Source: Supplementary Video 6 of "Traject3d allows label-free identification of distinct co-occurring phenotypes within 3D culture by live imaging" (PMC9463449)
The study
The authors grow human PC3 prostate cancer cells and derived sublines as 3D spheroids on a thin extracellular matrix coating, image them label-free by phase contrast every hour for days, and use software to assign each spheroid at each time to a state (lettered A-P) from size, shape and movement. Spheroids with similar sequences of states are grouped into numbered trajectories.

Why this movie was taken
It is one of 23 animations, one per trajectory; this is trajectory 6. Left to right: (1) motif, letter height giving the proportion of spheroids in each state, in 12 h intervals; (2) PCA map of states, drawn as coloured example outlines, with greyscale lines for transitions between states and circles for staying in a state (darker, larger proportion); (3) phase image of one computer-chosen representative spheroid, its outline coloured by current state, colours matching the letters; (4) its Area (red), Displacement (green) and DistanceTraveled (blue) against frame number. Printed clock 1 to 96 hrs. No scale bar; the representative's cell line or treatment is not stated.

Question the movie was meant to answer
How do state, shape, size and movement behave over time in spheroids of this trajectory?

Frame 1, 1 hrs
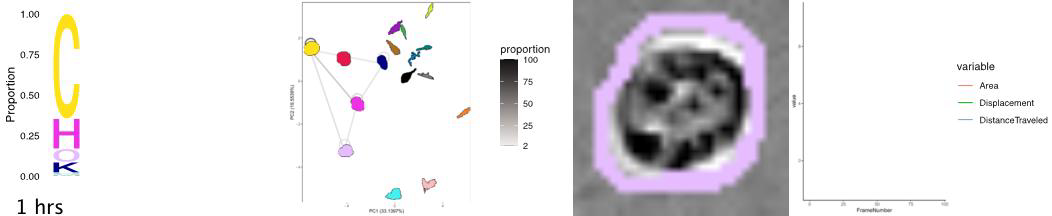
The system is a small PC3 prostate cancer spheroid on a thin matrix layer. In 3D cultures like this, cell-cell adhesion and actomyosin tension at the surface tend to keep a cluster round, while integrin attachment and actin-driven protrusion let it spread, elongate or crawl. Round form is not a given here: parental PC3 cells join mainly through N-cadherin, lack α-catenin and mostly form invasive clusters in Matrigel, with only a few staying spherical (PMC3554680). The experiment follows that balance hourly for four days, asking which shape, size and movement states spheroids sharing this trajectory pass through.

Over the first 12 h the group is mostly in compact states: about 64% of spheroids are in C, 18% in H, and smaller shares in O and K, whose example outlines are rounded to oval. The faint links among these states, strongest between C and H, suggest limited exchange between compact forms, with none leading to the elongated ones.

The representative is in O, a minority state here. It is nearly round, with a smooth bright phase rim and no protrusions, so its surface is probably under tension and it has not visibly invaded the matrix. Its dark, mottled interior fits thick, tightly packed material, but individual cells cannot be resolved, so cell number and viability remain open. The measurement traces are still empty, so growth and movement cannot yet be judged.

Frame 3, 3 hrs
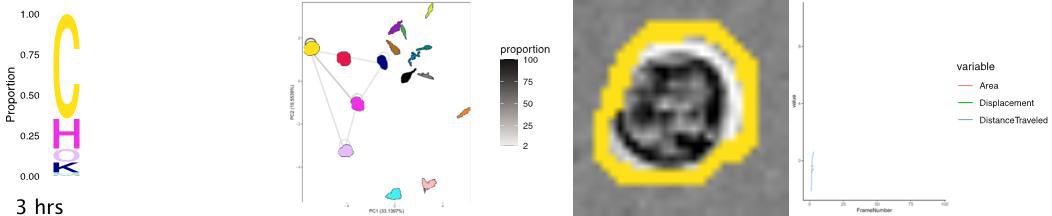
The representative spheroid switches from O to C by 2 h and is still in C at 3 h, joining the majority state along a link the group map already shows. It stays compact, rounding up at 2 h, then looking smaller and less even along one flank at 3 h, with its outlined area down by about 15%. No protrusion appears, so adhesion and cortical tension are probably still outweighing spreading on the matrix. As O and C are both rounded, the switch may reflect movement or size more than a new architecture.

The dark and light patches inside rearrange every hour. Cells shifting within the cluster, or the whole spheroid rolling on weak attachments, could do this, though focus changes could contribute. A fall in projected size this fast is likewise more probably a change of profile or focus than loss of cells.

The distance-travelled trace climbs steeply from its starting value. The same climb opens the trace in animations of other trajectories, so it does not show that this spheroid is moving, and the view is recentred on it, which hides any migration.

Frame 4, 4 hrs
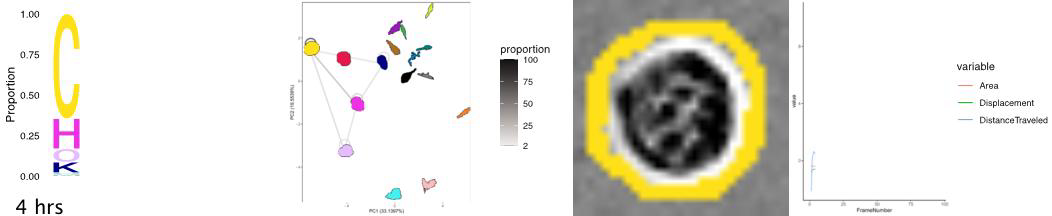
The spheroid stays in C and regains an even, round profile, so the uneven flank at 3 h was a passing deformation rather than the start of a protrusion. Its bright rim is again nearly continuous and its outlined area is about a fifth larger, reversing the shrinkage of the previous hour. A gain within one hour is too quick to credit to proliferation. More likely, cortical tension and cell-cell adhesion smoothed the surface, or the spheroid tilted or settled and showed a different profile; focus could also contribute.

Inside, the contrast has reorganised again, with small dark patches now separated by lighter bands. This fits continued cell rearrangement or rolling, but hourly sampling cannot separate them, and the bands cannot be called cell borders.

The distance-travelled trace remains near its early peak, so it gives no sign that movement has slowed. That peak is shared with other trajectories and cannot be credited to this spheroid.

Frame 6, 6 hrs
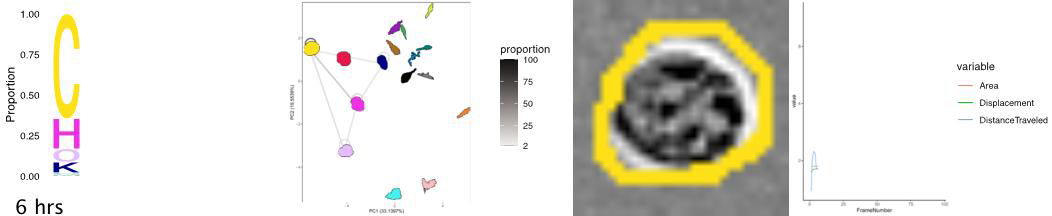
The spheroid deforms and recovers again while staying in C, so its compact form is being actively or elastically restored rather than held rigid. At 5 h it broadens, with one flank flattened and an angular corner opposite. By 6 h the corner has gone and the body is a smooth, slightly oval mass. A cell or small group at the edge probably pushed out or briefly gripped the matrix, then cell-cell adhesion and cortical tension drew the surface in. A tilt of an uneven cluster could give the same profile. The corner never extends into a process, so this is not evidence of invasion.

The bright rim thins at the corner at 5 h and partly returns at 6 h, which fits local flattening and re-rounding, though focus may contribute. Interior patches keep rearranging.

The distance-travelled trace now falls from its early peak, so it must report movement per interval rather than a running total. The fall comes at the same hours in other trajectories, so it does not tell us that this spheroid gripped the matrix or slowed.

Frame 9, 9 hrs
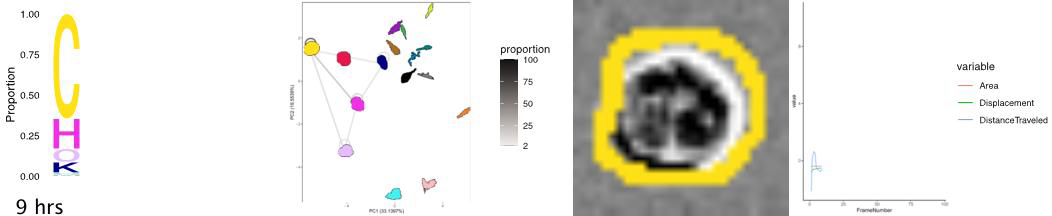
The spheroid now holds an asymmetric edge instead of rounding up within an hour. By 7 h one flank bulges beside a shallow notch, and by 8-9 h it forms a thin dark crescent, set off from the main body by a brighter band and ending in a blunt corner by 9 h. One or a few cells may be flattening onto the matrix through integrin adhesion and actin-driven spreading, while the rest stays under cortical tension. A loosely attached cell or a tilted cluster could look similar, and no long process has formed. The crescent also lies directly opposite the broadest phase halo, and a spheroid in another trajectory carries a dark crescent opposite its own broad halo, so uneven phase shading may draw or exaggerate it.

The spheroid visits O at 7 h and is back in C by 8 h, although the crescent persists. O and C therefore do not simply report edge smoothness; it may lie near their boundary.

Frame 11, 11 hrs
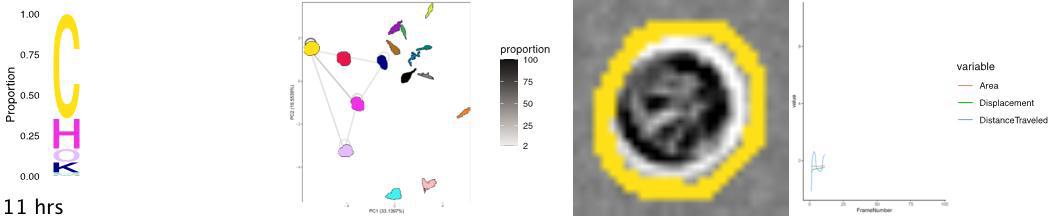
The spheroid pulls its flattened edge back in and becomes round again, so the asymmetry that began at 7 h was a reversible excursion lasting a few hours, not the start of spreading. At 10 h the blunt corner has gone and the dark crescent has merged into the body's margin, while the opposite shoulder looks pale and poorly defined. By 11 h the outline is nearly circular and the phase halo almost encloses it, as expected if the thin edge has thickened. Probably the edge cells released weak integrin attachments, and cell-cell adhesion and cortical tension drew them in; a tilted cluster rolling back could look much the same.

The bright cleft inside at 9 h is lost and a differently oriented band is present at 11 h, so the interior is still reorganising or turning.

The distance-travelled trace rises again just as the spheroid rounds up. Spheroids of other trajectories show a peak at the same 10-11 h, so a plate or stage offset common to the recordings explains it better than detachment here. It remains in C throughout.

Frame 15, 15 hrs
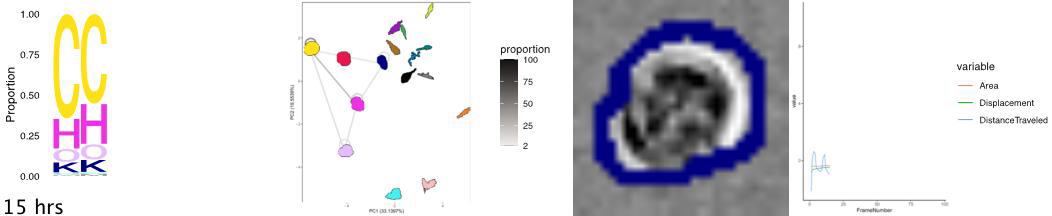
The spheroid loses its round form again, and this time the distortion is enough to change its state: it leaves C for K by 15 h, along a link present in the group map. One flank flattens and loses its bright rim at 12-13 h. The flat region shifts around the edge by 14 h, when a thick dark band lies along the margin, and by 15 h a blunt lobe bulges there between two shallow indentations. The opposite side keeps a broad halo and stays rounded. Edge cells are probably pushing out or gripping the matrix while cortical tension holds the rest, although a rolling, uneven cluster would also fit. The lobe is short and is not evidence of invasion.

The spheroid's outlined area is about 8% smaller at 15 h than at 14 h, so growth is not the driver. The Area trace does not follow such hourly changes: it is almost a straight line, and probably reports a smoothed or group average rather than this spheroid.

Across the group, the 12-24 h interval has less C (about 55%) and more H (about 25%), a modest shift among compact states.

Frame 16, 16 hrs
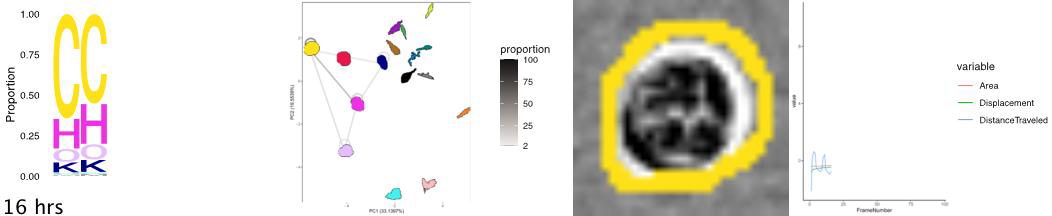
The spheroid takes its lobe back within an hour and returns from K to C, so the K shape was another reversible deformation rather than a step toward spreading. The blunt lobe and the indentations beside it are gone, and the body is nearly circular. Its bright halo now runs around most of the edge but stays weak on the flank where the lobe stood, so that side may still be lower or in closer contact with the matrix. Probably the edge cells lost a weak grip and cortical tension with cell-cell adhesion drew them in; a rolling cluster could also hide the bulge.

The interior turns darker and more sharply divided, with dark blocks separated by thin bright seams. This fits cells packing into a thicker, rounder mass, and the seams could be cell boundaries, but a focus shift could also sharpen them. The outlined area rebounds by about 12% in this one hour, too fast for growth, so the spheroid is being reshaped.

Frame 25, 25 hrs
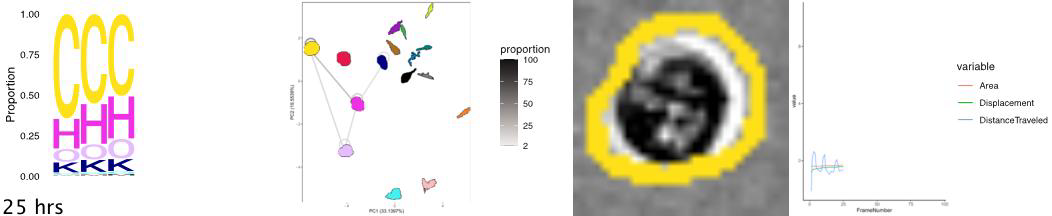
The spheroid stays compact through repeated hourly remodelling, remaining in C throughout. It turns angular and uneven by 19 h, becomes nearly round by 21-22 h, distorts again at 23 h and ends as a compact body with a blunt corner on one flank. As before, cortical tension and cell-cell adhesion probably restore the shape after edge cells push or grip. Its outlined area fluctuates hour to hour but is no larger in 13-24 h than in the first 12 h, so the projected size shows no net growth.

Inside, a thick dark rim surrounds a pale centre at 21-22 h, then breaks into patches by 25 h. PC3 spheroids in Matrigel can become hollow (PMC2364090), but such a brief ring suggests shifting cells or focus, not a stable lumen or dead core. The halo stays strongest on the same side throughout, which weakens whole-body rolling, unless uneven phase shading fixes it.

The distance-travelled trace peaks again near 20 h, but at the same hour in other trajectories, so it does not show this spheroid moving in bursts.

Across the group, the new interval has less C, about half, and more H, while elongated states remain essentially absent.

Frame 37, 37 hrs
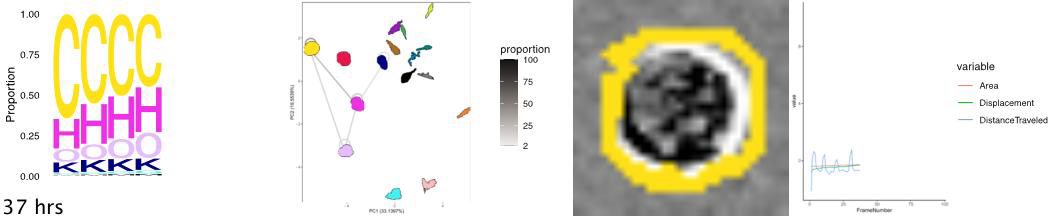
The spheroid spends these twelve hours cycling between round and slightly oval while staying in C throughout, so its compact form remains a stable condition it returns to. It is smooth at 27 h, elongates by 29 h, is round again at 31-33 h, skews at 35 h and is nearly circular at 37 h. Cell-cell adhesion and cortical tension probably keep countering brief pushes or grips by edge cells, and no process extends onto the matrix. Its interior patches never settle, fitting cell rearrangement or turning, with focus contributing.

The dark body keeps about the size it had in the first day, so this spheroid is not visibly growing, although the Area and Displacement traces drift slightly upward. The traces therefore probably describe the group rather than this spheroid. The distance-travelled peak at 30-31 h is again common to other trajectories and does not mark migration here.

Across the group, the new interval has C near 45%, with H and O larger and K similar. Elongated states stay essentially absent, so the population is shifting among compact forms rather than becoming invasive.

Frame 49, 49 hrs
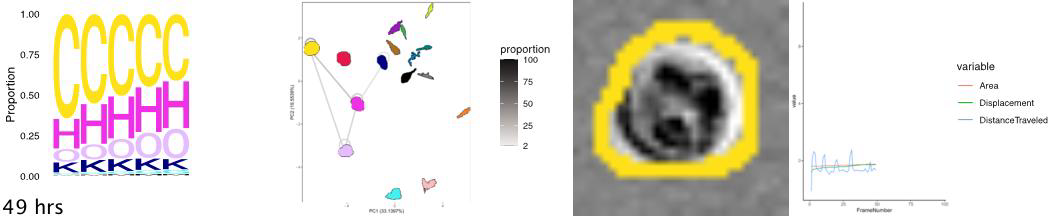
The spheroid becomes smaller in profile while staying compact: its dark body covers roughly an eighth less area in 37-48 h than in the preceding twelve hours, and the bright halo around it is broader. The cluster may be compacting into a taller, rounder mass under adhesion and cortical tension, or losing cells; a focus shift could also trade dark body for halo.

It keeps a partly recognisable internal arrangement. From 39 h a dark crescent recurs along the same flank, set off by a paler band and clearest at 39 and 47-49 h, and from 46 h a bright band stays beside a dark patch deeper inside. Such persistence argues against continuous rolling, but the crescent's place is weaker evidence, because it always lies opposite the broad halo, where uneven phase shading could fix it. It could still be edge cells packed or flattened around the mass. No process extends outward.

The spheroid visits O twice, at 41 and 44 h, each time for an hour, without an obvious change of body form.

Across the group, the new interval has C near 40%, H about 30% and O slightly larger, continuing the redistribution among compact states.

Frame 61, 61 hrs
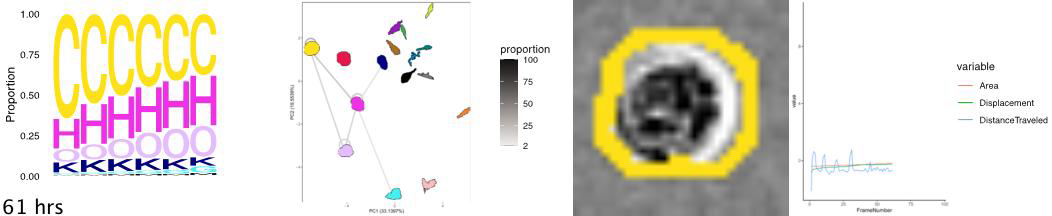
The spheroid opens a notch in its margin and largely closes it again, one more local break in a compact body that still resists spreading. It narrows with a blunt corner at 51 h and rounds up by 53-55 h. At 57-60 h a bright cleft cuts in beside the lower end of the dark crescent, and the state changes with it: C at 57 h, H at 58 h, O at 59 h and C again at 60 h. By 61 h only an uneven edge is left there. Neighbouring edge cells probably separated or were pulled apart, then adhesion and tension drew them together; one cell rounding up could look similar. H here needs no growth, since the outlined area is not larger at 58 h.

The crescent stays on the same flank, but the deeper patches rearrange, so the persistent internal order at 46-49 h was temporary. The dark body holds its reduced size.

Across the group, C falls just below 40%, O grows and K shrinks. G, whose example outline is blunt with a short point on one side, gains about 4% and a new link from H. A minority is therefore taking up less regular outlines, while elongated states remain essentially unused.

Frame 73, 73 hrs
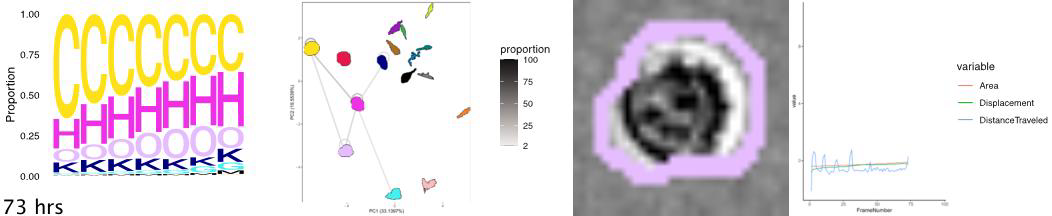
The spheroid re-seals and ends this interval as a compact, nearly round mass, so the notch at 57-60 h left no lasting defect. Its edge is still uneven at 62-65 h, but from 67 h the dark crescent mostly belongs to a thicker margin that encloses much of a paler, still-changing interior; a small cleft reopens at the lower edge at 68 h and is gone at 69 h. A bright halo also returns along the crescent's flank, as expected if that edge has steepened. Edge cells have probably packed tighter under adhesion and cortical tension, though a focus shift could also do this; a pale centre alone does not show a lumen or dead core.

State changes come more often than before: H at 64 h, O at 67-68 h and again at 72-73 h, with C between, and without matching lasting changes in the dark body. The software's outline, which takes in the halo, may tip it across the boundaries. The dark body's size is nearly unchanged from the preceding interval.

Across the group, C falls to about 35%, roughly equal to H; K regains share, O shrinks and M rises to a few percent, so the population is becoming more varied while remaining mostly compact.

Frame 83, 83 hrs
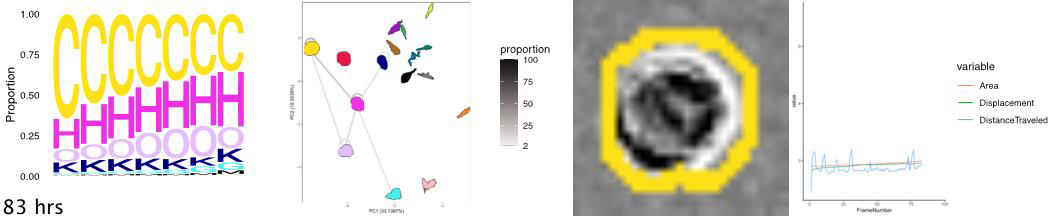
The spheroid stays compact while its state flickers: H at 75 h, C at 76 h, G at 77 h and C from 78 h on. At 75 h its body is round with a continuous dark margin and no lasting enlargement, as in its earlier one-hour visits to H at 58 and 64 h, so H is a boundary crossing for this spheroid. At 77 h, the only hour in G, the outline bulges around the separated dark crescent and dips beside it, which probably accounts for the irregular-shape label.

The distance-travelled trace peaks at 73 and 76-77 h, but other trajectories peak at the same hours. A displacement common to the recordings is therefore more likely than this spheroid becoming mobile, and it may even have nudged the state calls, which include movement.

The margin reopens: at 76-78 h the dark crescent stands apart behind a pale band on its usual flank, draws in by 79-80 h, shortens at 81 h and sits lower along the margin at 83 h. Edge cells may be loosening and repacking under cortical tension, though tilt, focus or uneven phase shading could contribute.

No process extends outward, and the group summary has not advanced to a new interval.

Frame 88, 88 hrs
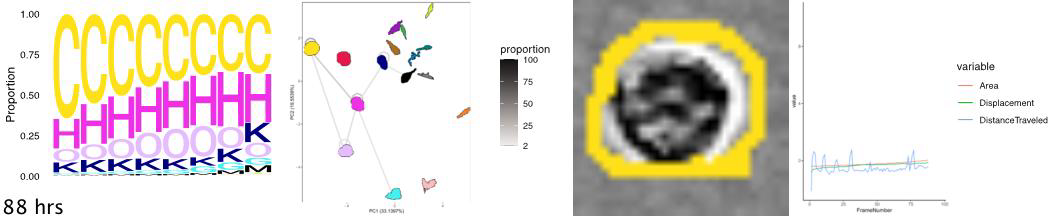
The spheroid keeps repacking its edge without leaving C, and ends this interval round again. The dark crescent shrinks to a small patch at 84 h and is drawn into a compact body at 85 h. It stands out along its usual flank again at 86-87 h, then joins a nearly continuous dark margin by 88 h. Edge cells are probably loosening and being pulled back by adhesion and cortical tension, though tilt, focus or uneven phase shading could hide and reveal them. A dark cap on the opposite flank lasts to 87 h, then breaks into patches, so the interior is rearranging too. The outlined area jumps by about 16% between 87 and 88 h, which is reshaping or focus rather than growth.

Across the group, the last interval keeps C near 36% and H close to 30%, but K rises to about 12% and overtakes O. M, whose example outline tapers to a point, gains a few percent, and a faint link from K to M appears on the map for the first time. A minority is probably losing perfect roundness along a route through K, while the strongly elongated states remain almost unused.

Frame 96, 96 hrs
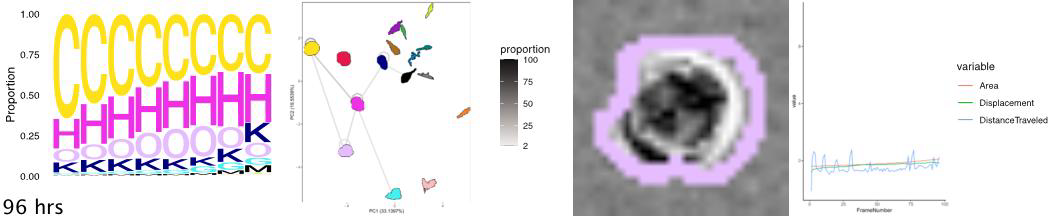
The spheroid partly separates and re-seals its edge once more, ending the four days compact and without an invasive process. The dark crescent pulls furthest from the body at 92 h, across a bright gap, while the main mass stays round. It draws close again at 93-95 h, then stands apart at 96 h as the spheroid enters O, its state at 1 h. One or a few edge cells are probably loosening and being pulled back by residual adhesion and cortical tension. A weakly attached or dying cell, or a change of focus, could look similar, and phase contrast cannot tell these apart.

Over the whole movie the spheroid does not grow. Its dark body covers over a quarter less area in the last 12 h than in the first, and its outline, which takes in the widening halo, about a tenth less. Compaction into a taller mass, cell loss or a drift in focus could each do this. The Area trace rises meanwhile, as expected if it averages the group; the travel peaks recur at the same hours in other trajectories, so migration of this spheroid is unmeasured.

Its group shifts from mostly C toward more H and, late, K; elongated states stay rare. The slight group rise in Area could reflect slow proliferation, which the representative does not show.

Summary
Spheroids keep a compact shape when cell-cell adhesion and cortical tension outweigh integrin-based spreading; that is known from other 3D cultures, and no molecule is labelled here. The representative spheroid stays compact for four days. It is in O at 1 h and in C for 81 of 96 hours, with brief visits to O (7, 41, 44, 59, 67-68, 72-73 and 96 h), K (15 h), H (58, 64 and 75 h) and G (77 h); most visits fall between 58 and 77 h. Its edge repeatedly deforms and recovers: a dark crescent appears at 8-9 h and is gone by 11 h, a lobe at 15 h is gone by 16 h, and a notch at 57-60 h is mostly closed by 61 h. The crescent stands apart again at 96 h. Interior patches keep changing, so cells are probably rearranging, though turning or focus could contribute. The dark body shrinks by over a quarter and the outline by about a tenth between the first and last 12 h, and no invasive process forms.

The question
The movie answers this partly. State is clear for the group: C falls from about 64% (first 12 h) to 37% (61 h) and 36% (last 12 h), while H rises from 18% to about 30%. O grows, then gives way to K in the last interval, when M gains a few percent and a faint K to M link appears. Elongated states remain rare. For the representative, shape stays compact with brief distortions (9, 25, 96 h) and its projected size falls. The Area and Displacement traces nevertheless drift upward, so they probably average the group. The distance-travelled peaks (about 3, 11, 20 and 31 h) recur at the same hours in the four other trajectories checked, and those at 73 and 77 h in three of them. They therefore probably reflect offsets common to the recordings, not migration. With a recentred view and no scale bar, this spheroid's movement cannot be judged. One spheroid also cannot represent the minority entering K or M.

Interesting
1. The dark crescent recurs on the same flank (9, 39-59, 76-96 h). It could be a loosely attached cell group or a local adhesion site. Uneven phase shading is a strong alternative: it lies opposite the broad halo, as does a dark crescent in a trajectory 5 spheroid. Confidence is high that it recurs, low on cause. Confocal imaging with membrane, paxillin and death markers would test this.

2. The representative shrinks in profile while its group's Area trace rises. Compaction into a taller mass, cell loss or focus drift could explain it. Confidence is moderate in the shrinkage, low on cause. Confocal volume with nuclear counts and a death reporter would separate these.

3. K and M gain share late, although the representative does not follow. Some spheroids may be losing compactness through altered adhesion, growth or matrix remodelling. PC3 cells lack α-catenin and need N-cadherin to invade collectively, and restoring α-catenin made them more epithelial and slower (PMC3554680), so junction type may matter more than junction loss. Confidence is moderate in the group shift, low on mechanism. Longer imaging of individual spheroids with N- and E-cadherin, proliferation and death reporters would show whether these states precede invasion.

